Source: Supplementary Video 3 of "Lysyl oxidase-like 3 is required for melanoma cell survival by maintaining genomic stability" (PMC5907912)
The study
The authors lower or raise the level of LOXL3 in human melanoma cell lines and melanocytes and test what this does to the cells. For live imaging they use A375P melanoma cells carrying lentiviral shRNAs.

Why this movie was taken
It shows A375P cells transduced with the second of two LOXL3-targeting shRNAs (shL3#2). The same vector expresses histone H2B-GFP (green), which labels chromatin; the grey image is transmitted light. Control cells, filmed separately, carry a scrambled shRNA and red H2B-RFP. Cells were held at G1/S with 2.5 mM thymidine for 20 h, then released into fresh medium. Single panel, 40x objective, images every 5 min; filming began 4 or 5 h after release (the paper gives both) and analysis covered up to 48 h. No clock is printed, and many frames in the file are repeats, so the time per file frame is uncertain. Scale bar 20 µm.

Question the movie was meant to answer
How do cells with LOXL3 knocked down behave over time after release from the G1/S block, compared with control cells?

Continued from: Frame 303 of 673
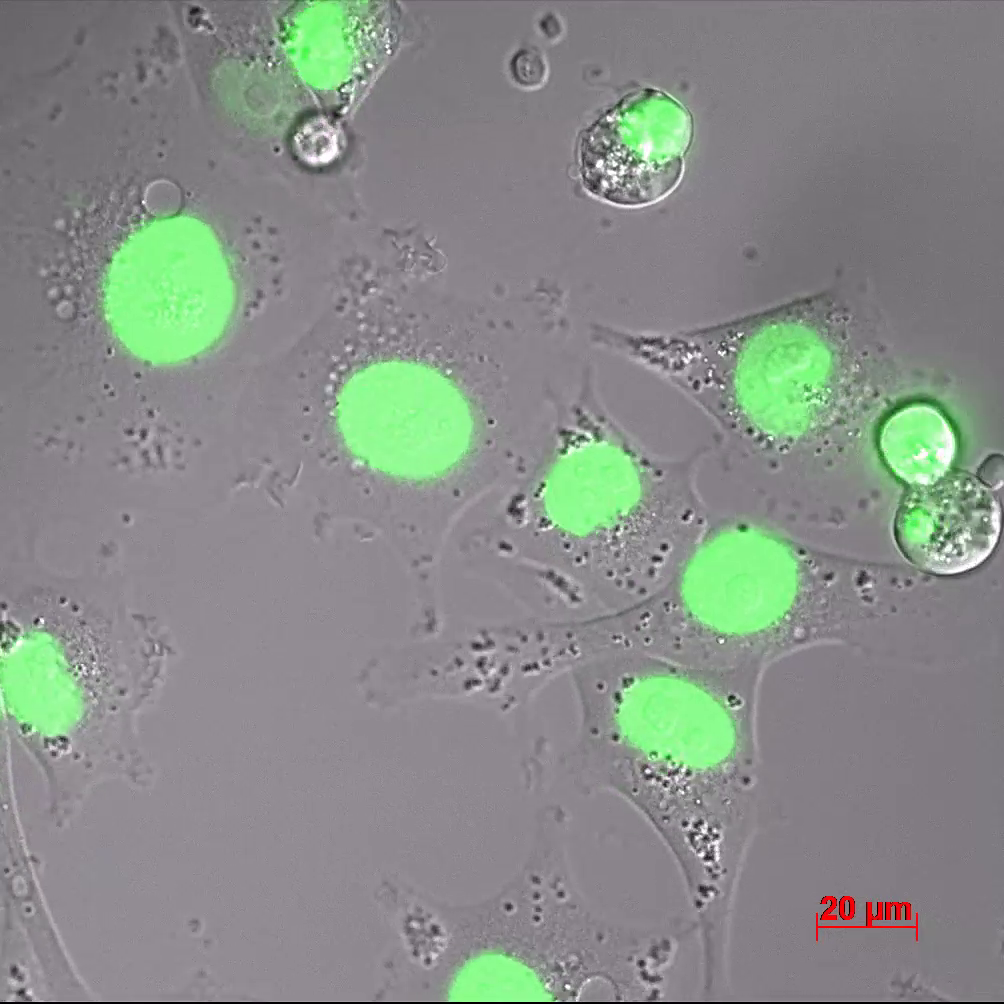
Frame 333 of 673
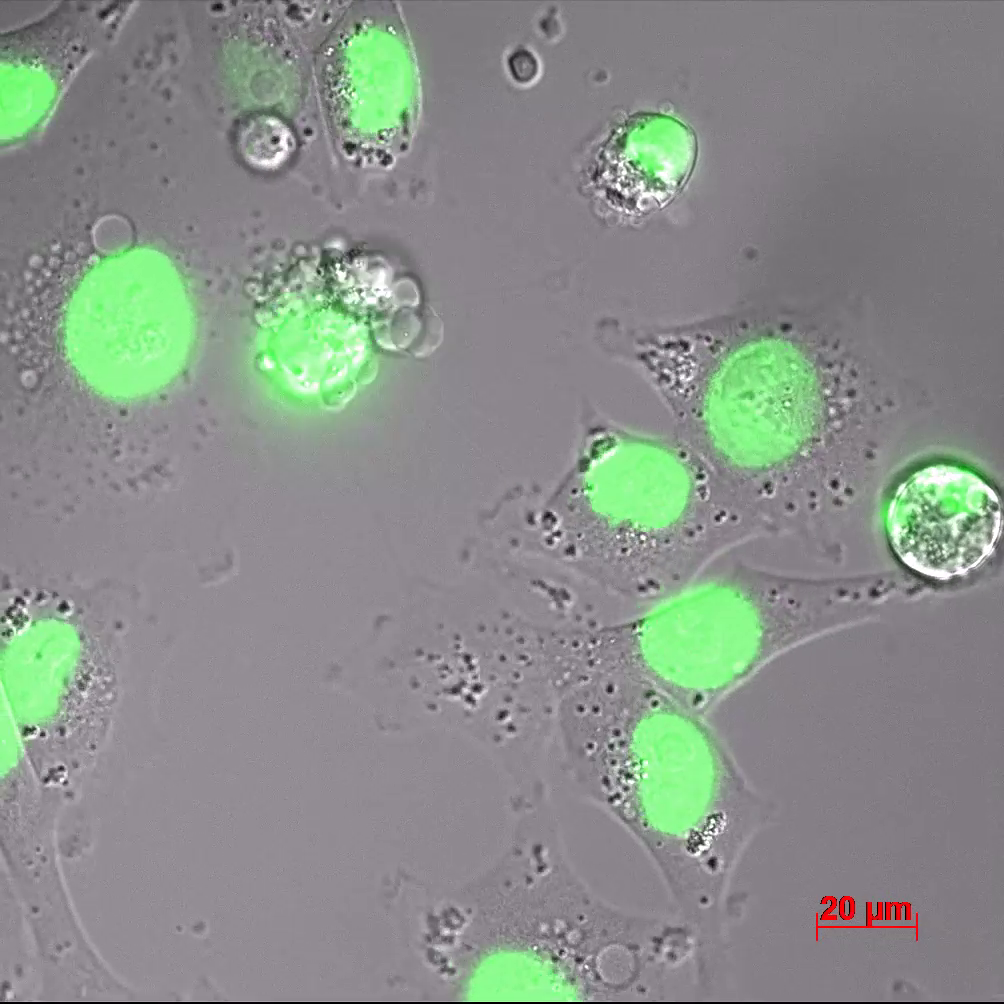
A third cell now dies, again apparently without mitosis, and this time it is one of the large-nucleus cells whose fate was open. It stays flat with a smooth, uncondensed nucleus about 27 µm across for most of the interval. It then abruptly retracts and blebs over its surface, its H2B-GFP clumping into a smaller, uneven mass. This again suggests apoptosis, though a brief mitotic entry just before collapse cannot be excluded. Unrepaired replication damage could kill such a cell before division, but H2B cannot show damage, and thymidine alone can cause it. The cell had clear perinuclear vacuoles, as did the first to die; its large neighbour has them too and survives.

The right-hand corpse draws its two bodies back into one sphere, so they were connected all along and the cell had not fragmented. The upper corpse shrinks and frays, perhaps as its membrane begins to fail, though H2B-GFP stays inside. The other nearby cells, including the upper central sister, stay spread and motile, with no visible mitosis.

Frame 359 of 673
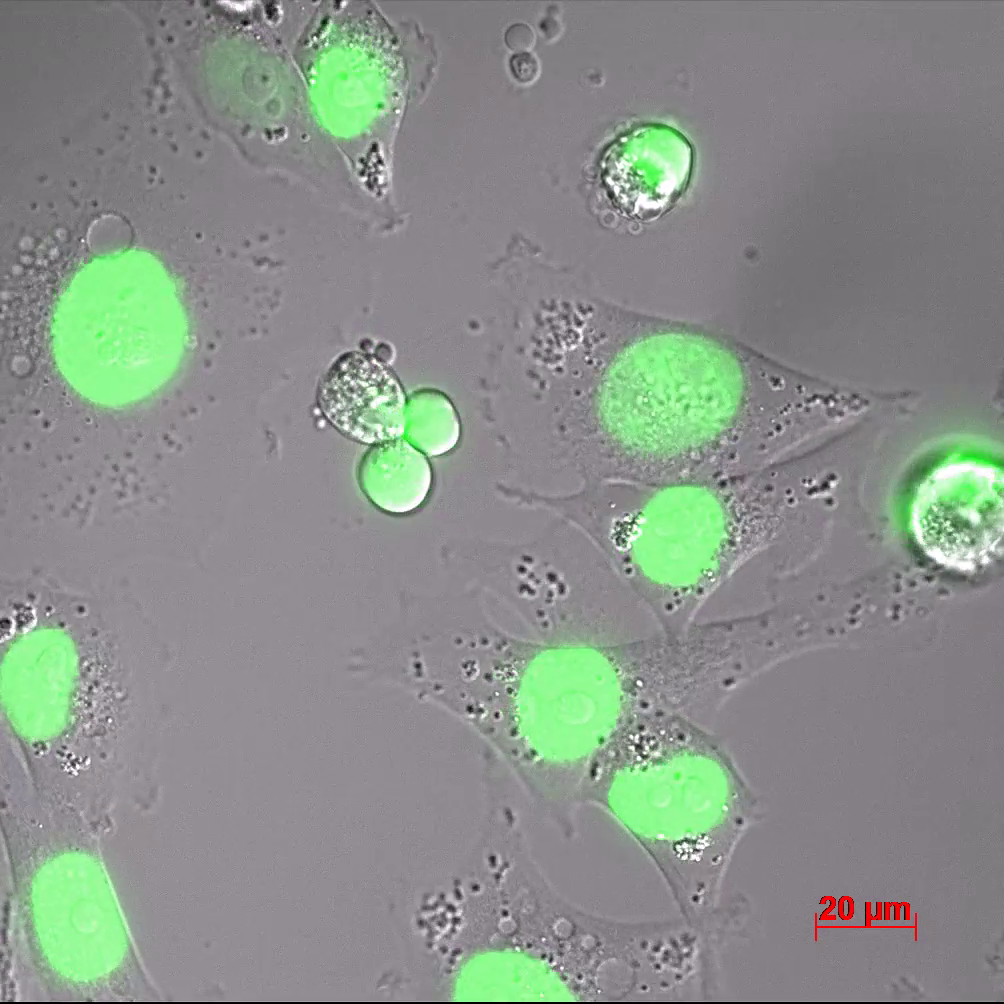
The third dying cell moves from violent blebbing to sorting its contents into compartments, which strengthens the case for apoptosis. H2B-GFP leaves the uneven mass and gathers in a few blebs, which end as two smooth spheres, while the granular organelles collect in a separate body with little H2B. Caspase-driven nuclear breakdown and actomyosin contraction can push fragmented chromatin into blebs like this. The spheres look evenly filled, perhaps from nucleosomes freed by DNA cleavage, though signal saturation could hide clumps. All three parts still touch, so they may not have separated.

Its large neighbour survives flat and vacuolated, its nucleus still about 30 µm long and uncondensed. In the right-hand group, one nucleus moves about 30 µm into the process its cell had already extended, leaving a long tail, so polarity and nuclear transport still work. A large-nucleus cell also moves in at the lower left. No cell visibly enters mitosis, and survivors remain in interphase.

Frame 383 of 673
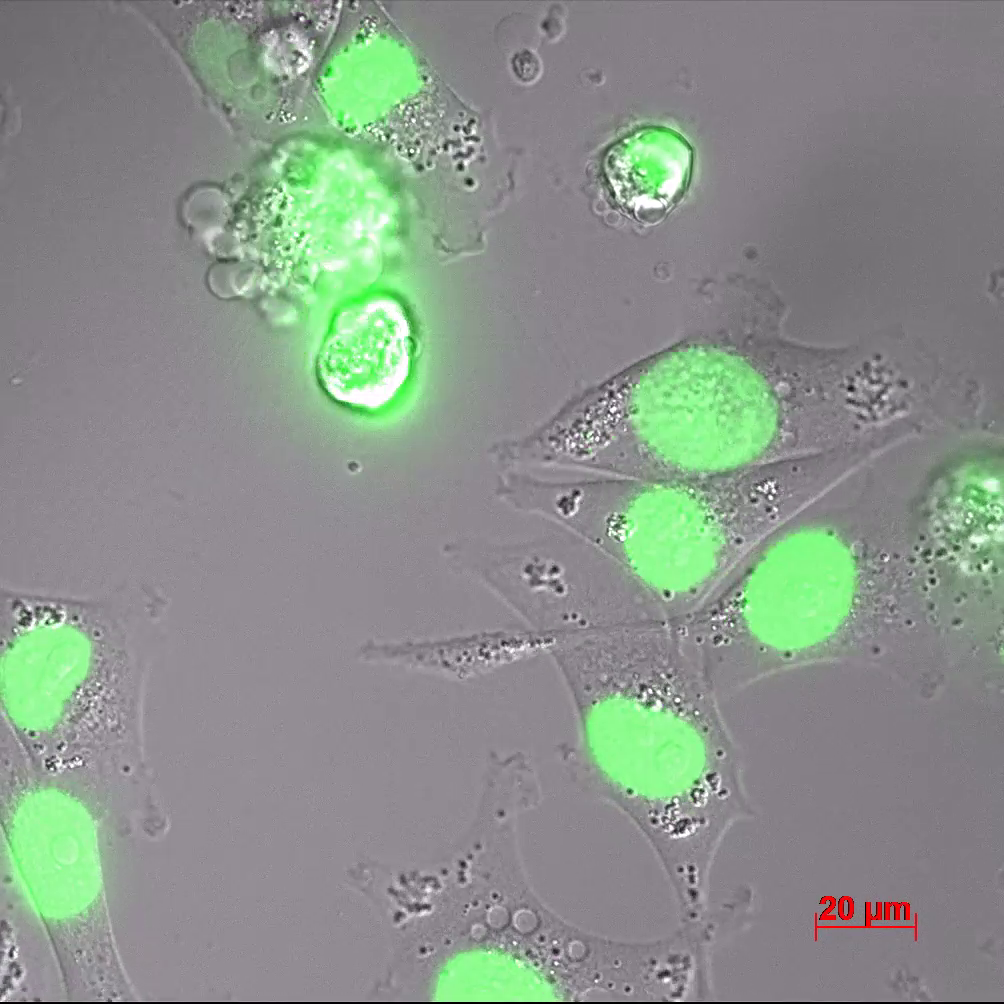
A fourth cell dies: the large vacuolated neighbour, which had outlived the third. Its uncondensed nucleus, nearly 30 µm across, stays flat until just before the current frame. The cell then rapidly loses its spread margins and becomes a thick, blebbing mass with patchy H2B-GFP, probably another apoptosis. Again no mitosis is seen first, though a very brief entry could be missed. Vacuoles preceded at least three of the four deaths, which links them to stress but not to a cause; another vacuolated, large-nucleus cell survives below.

The third corpse resorbs its H2B-rich spheres, blebs again and compacts, so that sorting was reversible and its parts were still connected. The right-hand corpse suddenly turns from a sharp, refractile sphere into a dull, granular mass, which suggests membrane rupture and secondary necrosis.

Among the survivors, one nucleus travels about 50 µm into its cell's rightward process, much of it in a quick jump, leaving a thin tail. Motility therefore persists while visible divisions do not resume.

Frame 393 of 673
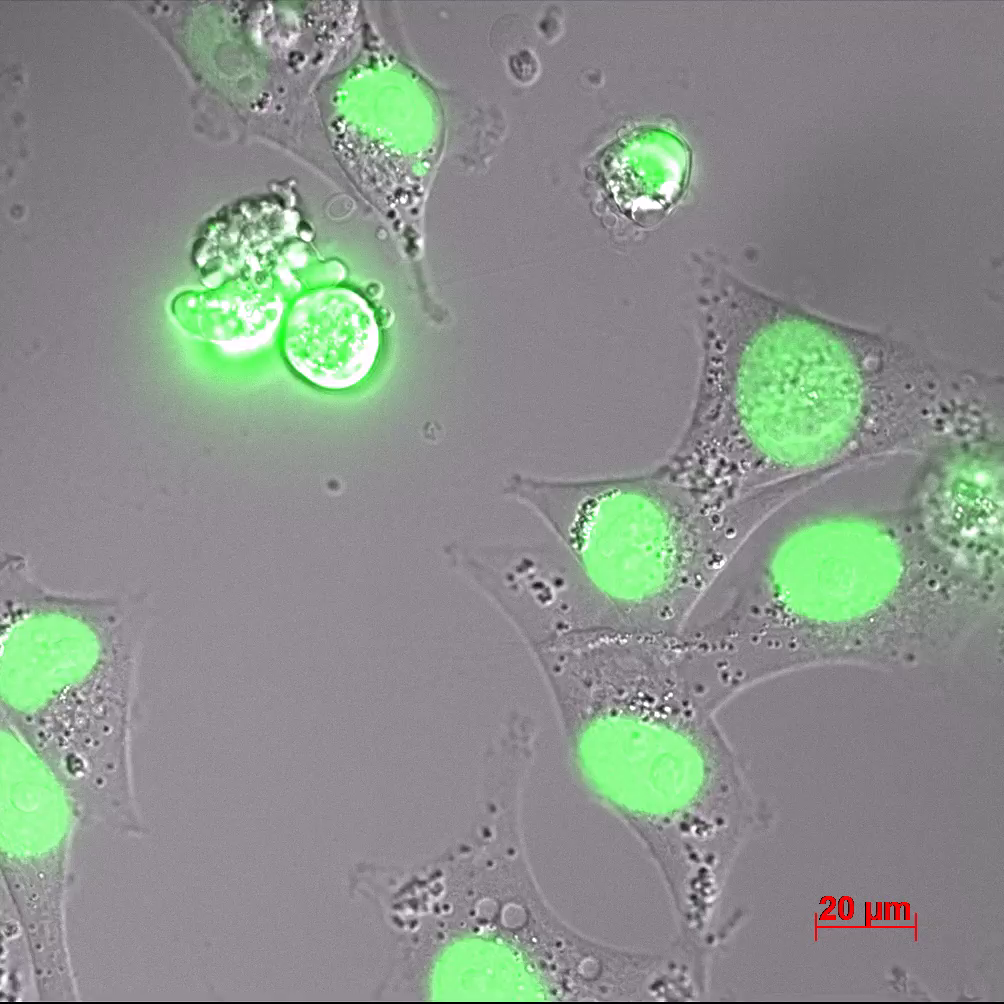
The fourth dying cell now sorts its contents much as the third did, which strengthens the apoptosis reading. It first contracts from a wide, blebbing mass; its H2B-GFP then moves into a smooth-edged lobe, leaving the granular organelles in a separate, knobbly body with little H2B. Actomyosin contraction probably squeezes broken-down nuclear material into large blebs. The lobes still touch, and the third corpse's compartments later merged again, so this need not be final fragmentation. That third corpse has rounded into a smooth sphere.

The upper central sister, still beside the faint cell, narrows to a trailing point and again carries a small H2B-GFP spot outside its main nucleus. Because the spot keeps returning with this one cell, a micronucleus left by missegregation is the likelier reading, though engulfed debris remains possible.

The cell that left a thin tail now retracts it by nearly 40 µm, as rear adhesions presumably release, completing that migration step. No survivor visibly enters mitosis.

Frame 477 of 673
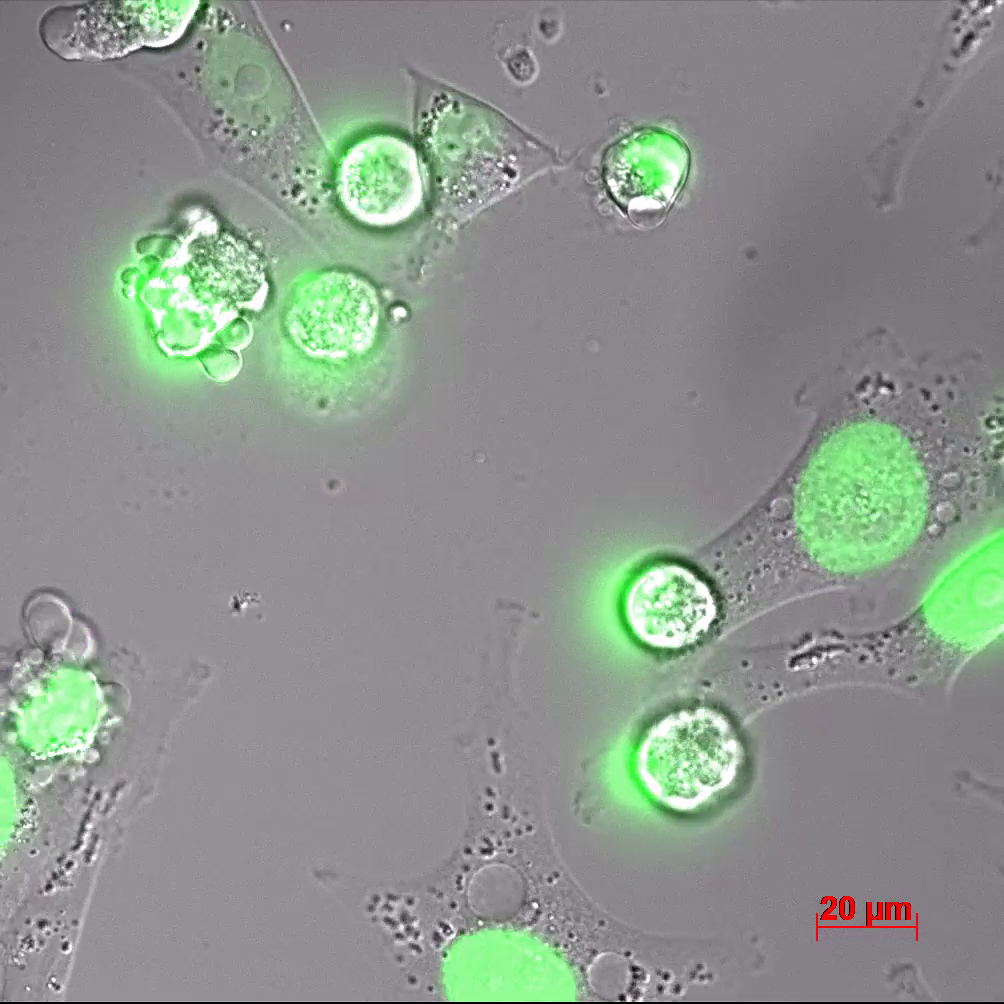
Death now spreads quickly: five more cells detach and bleb, again with no mitosis seen first. They are, in order, the upper central sister, a lower-right cell, the lower central sister with vesicles packed beside its nucleus, a cell at the upper-left edge and finally one at the left. Most were spread with smooth nuclei beforehand. Three became spheres, but only after violent blebbing, and these show no plate and do not divide, so dying fits better than mitotic rounding.

Both daughters of the bright central division are now dead. Each completed mitosis with its mother and died in the following interphase, about 120 and 136 distinct images after cleavage. Damage inherited from the mother, or made during her mitosis, would explain a shared fate. The upper sister's extranuclear H2B spot makes missegregation plausible, but the lower one showed no such spot, and with unrelated cells dying too, one pair cannot prove it.

The fourth corpse merges its lobes, stays smooth, then blebs again. The third balloons and its H2B-GFP spreads diffusely into the sac, probably as nuclear and then plasma membranes fail.

Faint cells survive, perhaps because less vector means weaker knockdown, yet several bright cells also survive, including the lower one with enlarging vacuoles.

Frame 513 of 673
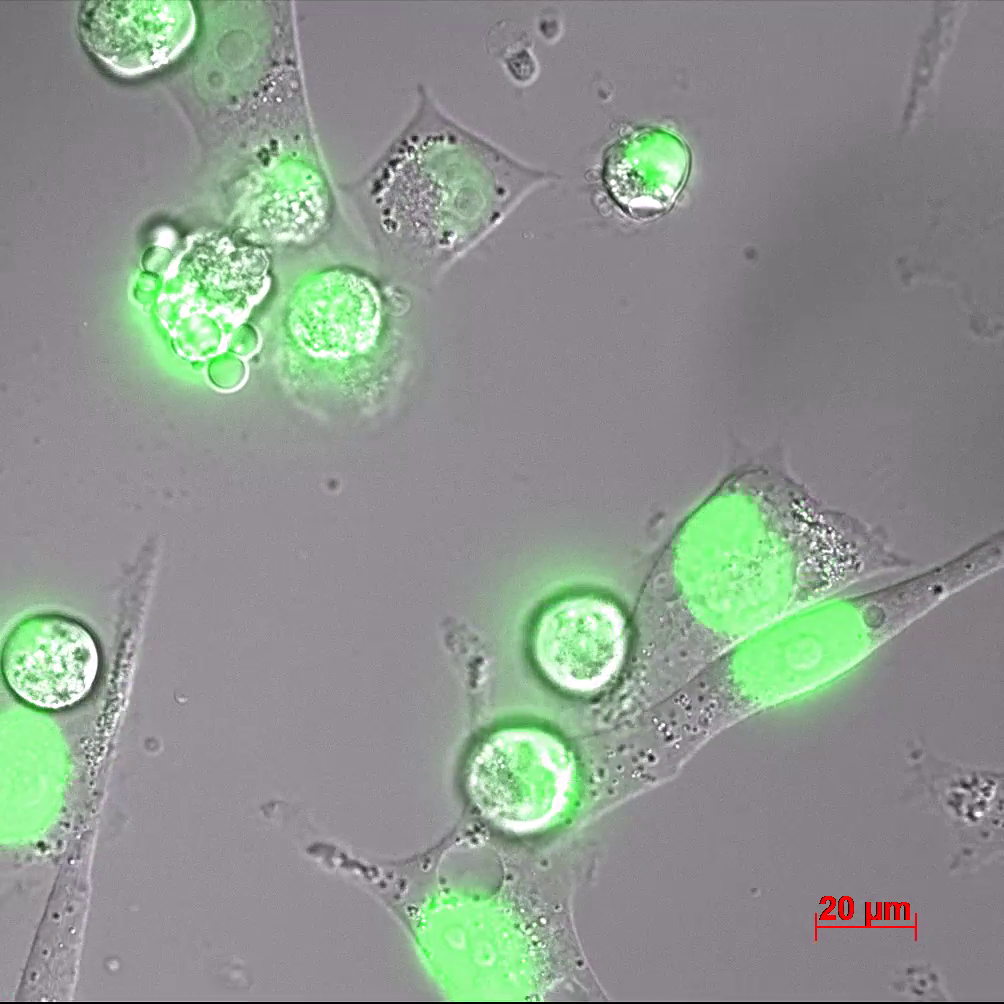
The recent deaths are progressing, and no further cell clearly dies or divides. The left cell briefly separates an H2B-GFP-rich lobe from its granular, blebbing remainder, then draws both into a smooth sphere. Sorting followed by re-rounding again shows that compartments stay connected, and that a round shape here need not mean mitosis. The upper-left dying cell rounds too. The corpse of the probable upper central sister abruptly turns from a refractile sphere into a dull, granular mass, probably as its plasma membrane ruptures in secondary necrosis.

At the right, two bright survivors migrate down and left, while the two nearby spheres shift the same way, probably pushed or carried by attachment. Just before the current frame, the large-nucleus cell abruptly pulls in its rear, bunching its vesicles beside a narrower, brighter nucleus. This could be trailing-edge release or early death; it has no blebs or condensed chromosomes. The faint cells and the vacuolated lower cell remain alive.

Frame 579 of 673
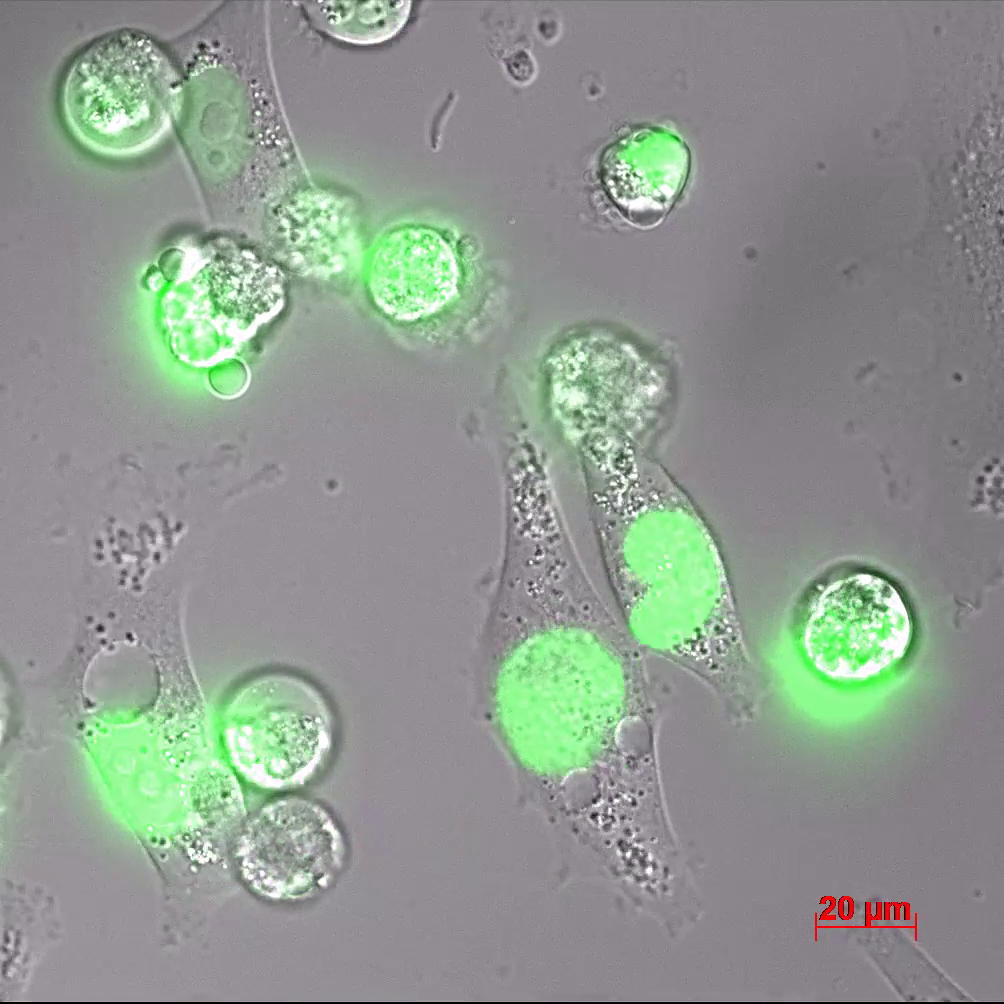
Death continues in this field while the surviving cells keep migrating, still without a visible mitosis. The elongated neighbour is probably the next to die. Its nucleus is smooth until its spread body vanishes from one image to the next, and a blebbing, H2B-GFP-rich mass appears where its long process left the field at the right, so it seems to have collapsed toward that end; the mass then rounds into a sphere. A dull granular body that arrives with it is probably the old right-hand corpse, last seen at that edge, rather than a piece of the new one.

The large-nucleus cell that had pulled in its rear spreads again, its vesicles moving out to both ends, so that was trailing-edge release rather than early death. Clear vacuoles sit beside its uncondensed nucleus, as in several cells that died. A cell with a notched nucleus enters at the right, briefly rounds without condensing, re-spreads and tows the granular body.

The lower vacuolated cell migrates left with two corpses, presumably stuck to it. One swells into a clear sac and the other loses nearly all H2B-GFP, fitting membrane failure. A faint cell at the top rounds up but keeps an intact nucleus with nucleoli, so this is loosened adhesion or early stress rather than mitosis.

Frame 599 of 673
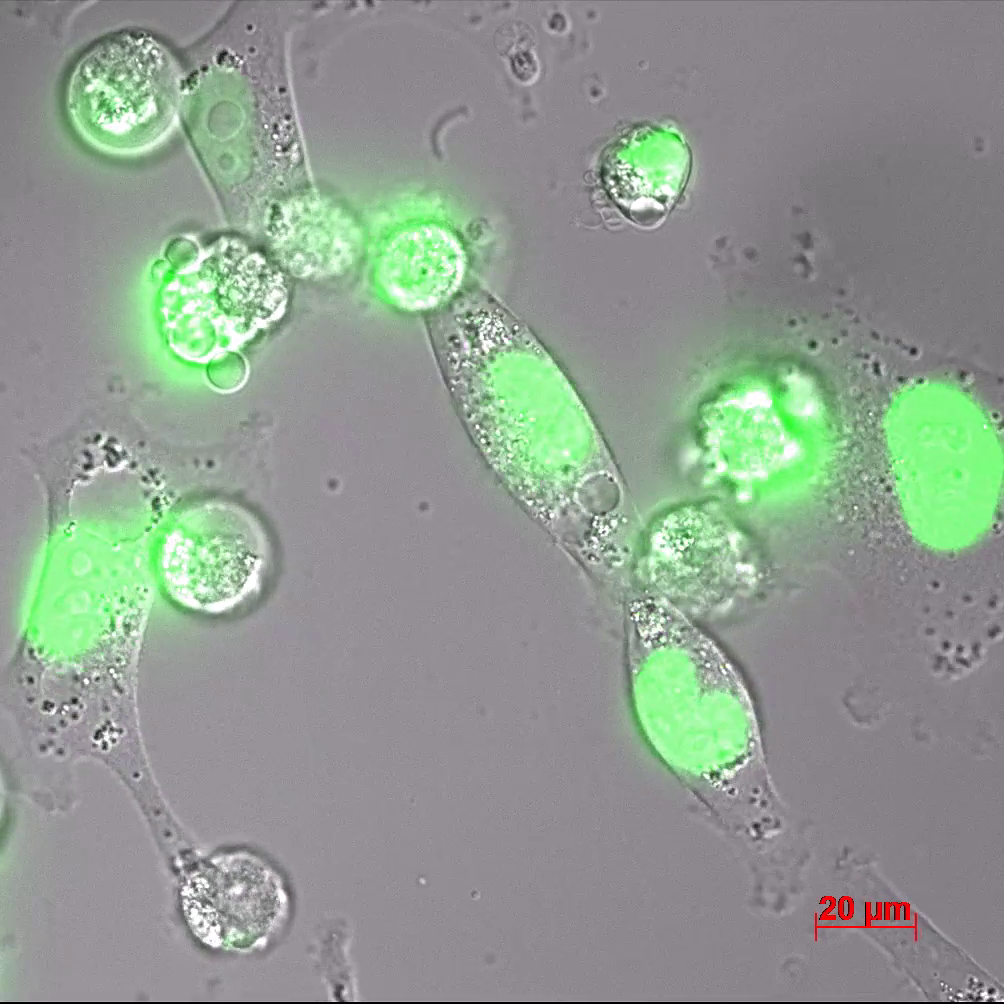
The survivors keep migrating and towing dead neighbours, and still no cell visibly enters mitosis. The large-nucleus cell retracts its lower process, becomes compact, then re-extends upward, its nucleus shifting about 30 µm and narrowing; this is another contract-and-extend migration step rather than death. The notched cell slides past it the other way, pulling the granular corpse, while its cleft moves from the left to the upper right, again fitting nuclear rotation.

The H2B-GFP-rich sphere, probably the dead elongated neighbour, drifts in, then abruptly turns knobbly and blebs. Renewed blebbing suggests cortical contraction can restart, so it probably still had an intact membrane and some ATP. It touches the granular corpse in passing and parts from it again, which fits two separate dead cells.

A flat cell enters from the right with an uncondensed nucleus about 34 µm long, again compatible with G2 or polyploidy. The lower vacuolated cell survives, its long tail still attached to one corpse. The faint cell at the top briefly re-spreads, rounds again with its nucleus and nucleolus still intact, and leaves; it was alive and in interphase when last well seen.

